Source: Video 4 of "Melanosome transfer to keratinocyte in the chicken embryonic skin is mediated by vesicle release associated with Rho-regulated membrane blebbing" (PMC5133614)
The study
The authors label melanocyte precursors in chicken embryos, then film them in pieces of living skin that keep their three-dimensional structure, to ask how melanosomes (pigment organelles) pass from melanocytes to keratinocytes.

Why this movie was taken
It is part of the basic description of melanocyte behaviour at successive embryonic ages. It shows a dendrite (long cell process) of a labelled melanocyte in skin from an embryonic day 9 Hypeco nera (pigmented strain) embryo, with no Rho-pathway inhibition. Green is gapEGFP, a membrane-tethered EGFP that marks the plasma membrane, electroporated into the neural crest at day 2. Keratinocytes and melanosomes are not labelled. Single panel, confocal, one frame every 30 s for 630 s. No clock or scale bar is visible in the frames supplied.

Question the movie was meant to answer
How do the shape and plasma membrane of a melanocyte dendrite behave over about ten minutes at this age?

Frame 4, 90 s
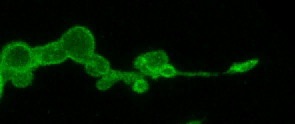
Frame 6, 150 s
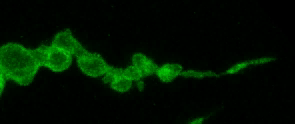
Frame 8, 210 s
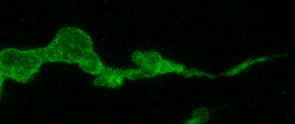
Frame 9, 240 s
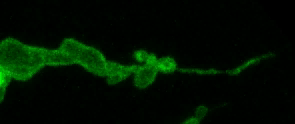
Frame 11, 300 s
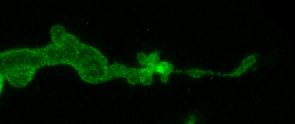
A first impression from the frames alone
Some blebs collapse in width but keep their reach, as if the apex were held. Seen: the large sphere at 90 s becomes a narrow upright finger by 120 s, and the finger stands about as far from the shaft as the sphere did. At the same site, the sphere at 540 s becomes a lobe with a thin spike by 570 s and a finger by 600 s, again with little loss of reach. The dome at 210 s instead sank to a low shoulder by 240 s, so two modes of collapse may coexist. Known: in other cells a free bleb usually retracts toward the cell body as its cortex re-forms. Inference: a fixed apex with collapsing flanks could mean that the bleb briefly stuck to a neighbouring cell or matrix, which would matter for handing membrane to keratinocytes. A new small protrusion starting as the bleb collapses, or a change of focus, could look similar.

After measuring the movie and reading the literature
Skin-cell bulge narrows, but tip is not held
Two bulges on one chick pigment-cell arm seem to shrink into fingers without losing reach, but in both of them the tip of the bulge moved or sank, so the idea that something held it is not supported.

First, what could not be tested. This movie has no keratinocyte, matrix, adhesion or actin label, no volumes, and one frame every 30 s. Adhesion cannot be tested directly; only its prediction of a fixed apex can.

Melanocyte dendrites in E9 chick skin bleb vigorously. Two large blebs at one shaft bend seemed to become fingers without losing reach. Narrowing with kept reach is seen in 2 of 2 events, but the bleb's own apex stays fixed in 0 of 2.

Between 90 and 120 s width at a fixed height falls from 33 to 18 px, about 3.9 to 2.1 um (scale estimated from Fig 2e). The tip ends 8-9 px to the side and 4 px further out, with the outline up to 0.9 um beyond the old sphere at four thresholds. The right edge withdraws 17 px and the left moves 2. Against my reading, 80% of the old apex patch remains covered, so the finger is probably continuous with part of the sphere.

In the second event the 540 s apex sinks about 7 px by 570 s. The spike stands 9 px away on the flank, where a dim lobe was present at 510 s. Against my reading, the spike's tip then stays within about 3 px per axis to 600 s. That could reflect an attached fibre, or simply a slow filopodium; the sphere hides continuity at 540 s.

A dome at 210 s sinks with 0-1 px of new ground, so the measurement recognises plain retraction. Of 12 frame pairs starting tall, 3 keep the apex within 4 px, and none is a sphere narrowing to a finger. Similar reach is not clearly above chance (9 tall pairs, 7.1 expected, p=0.11), but 22 frames give little power.

In Video 6, E9 control at 10 s, no anchored collapse was clear by eye in three crops; this was not quantified. Fig 2e, the only figure of this movie, follows another bleb and crops this one. The text I read does not discuss apex behaviour.

The best reading, at about 70%, is turnover of adjacent protrusions or partial re-expansion of a retracting bleb, with focus changes contributing. Retraction over 1-2 minutes is described, and the nearest case I opened has blebs sharing sites with filopodia-like protrusions in macrophages. What is left as new is one event of one-sided collapse in one dendrite, with its cause untested.

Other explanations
1. Apex of the bleb held by a neighbour or matrix while the flanks collapse (about 10%). For: narrow shape, similar height, old apex patch 80% covered in event 1, spike tip nearly still at 570-600 s. Against: apex fixed in 0 of 2 events; 1 um sideways shift and 0.5 um further out in event 1; sinking in event 2. A tether that itself moves is not excluded. Fig 2e's bright field crops off the top of this bleb.

2. Focus or out-of-plane tilt as main cause (about 15%). For: the lobe at 510 s is dim and blurred, later sharp; a tilting bleb could also look narrower and displaced. Against: 90 and 120 s outlines are both crisp. The caption does not say whether Video 4 is a projection or one plane.

3. A pre-existing filopodium or retraction fibre beside the bleb, event 2 only (about 40% for that event; compatible with the best reading). For: something stands near x 72-80 at 510, 570 and 600 s, with a small bump at 630 s. Its near-still tip at 570-600 s could mean that this fibre, rather than the bleb, is attached. Against: continuity at 540 s is hidden by the sphere edge.

4. Stage drift or display scaling (under 5%): small tail shift in the event frames, stable over four thresholds.

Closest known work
Nearest opened: PMC3782453 (passages): in matrix-invading macrophages, blebs expand along existing filopodia-like protrusions, measured every 15 s. Same: bleb and finger share a site, like event 2. Differs: cell type, invasion, bleb runs outward along the filopodium.
PMC4632591 (opened, passages): blebs retract over 1-2 min as a re-formed cortex draws membrane back; may start further blebs. Differs: axisymmetric model, no sphere-to-finger change.
PMC2994655 (opened, passages): blebs, filopodia and lamellipodia coexist in zebrafish progenitors. Differs: no collapse geometry.
PMC5133614 (opened): same movie; blebbing reported, collapse geometry not analysed.
Left as new: one event (90-120 s) of one-sided bleb collapse in an E9 melanocyte dendrite. No paper on a held bleb apex turned up in the searches, which cover openly licensed titles and abstracts only.

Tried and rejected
Fixed bleb apex by outline overlap at four thresholds: 0 of 2 events. Drift as cause: too small in the event frames, though 4.1 px at 60-90 s with a moving reference. Persistence of reach against shuffled frames: p=0.11, underpowered. Search by eye in 10 s footage of Video 6: none clear, not quantified. Bright-field background of Fig 2e as evidence for a neighbour: cropped out.

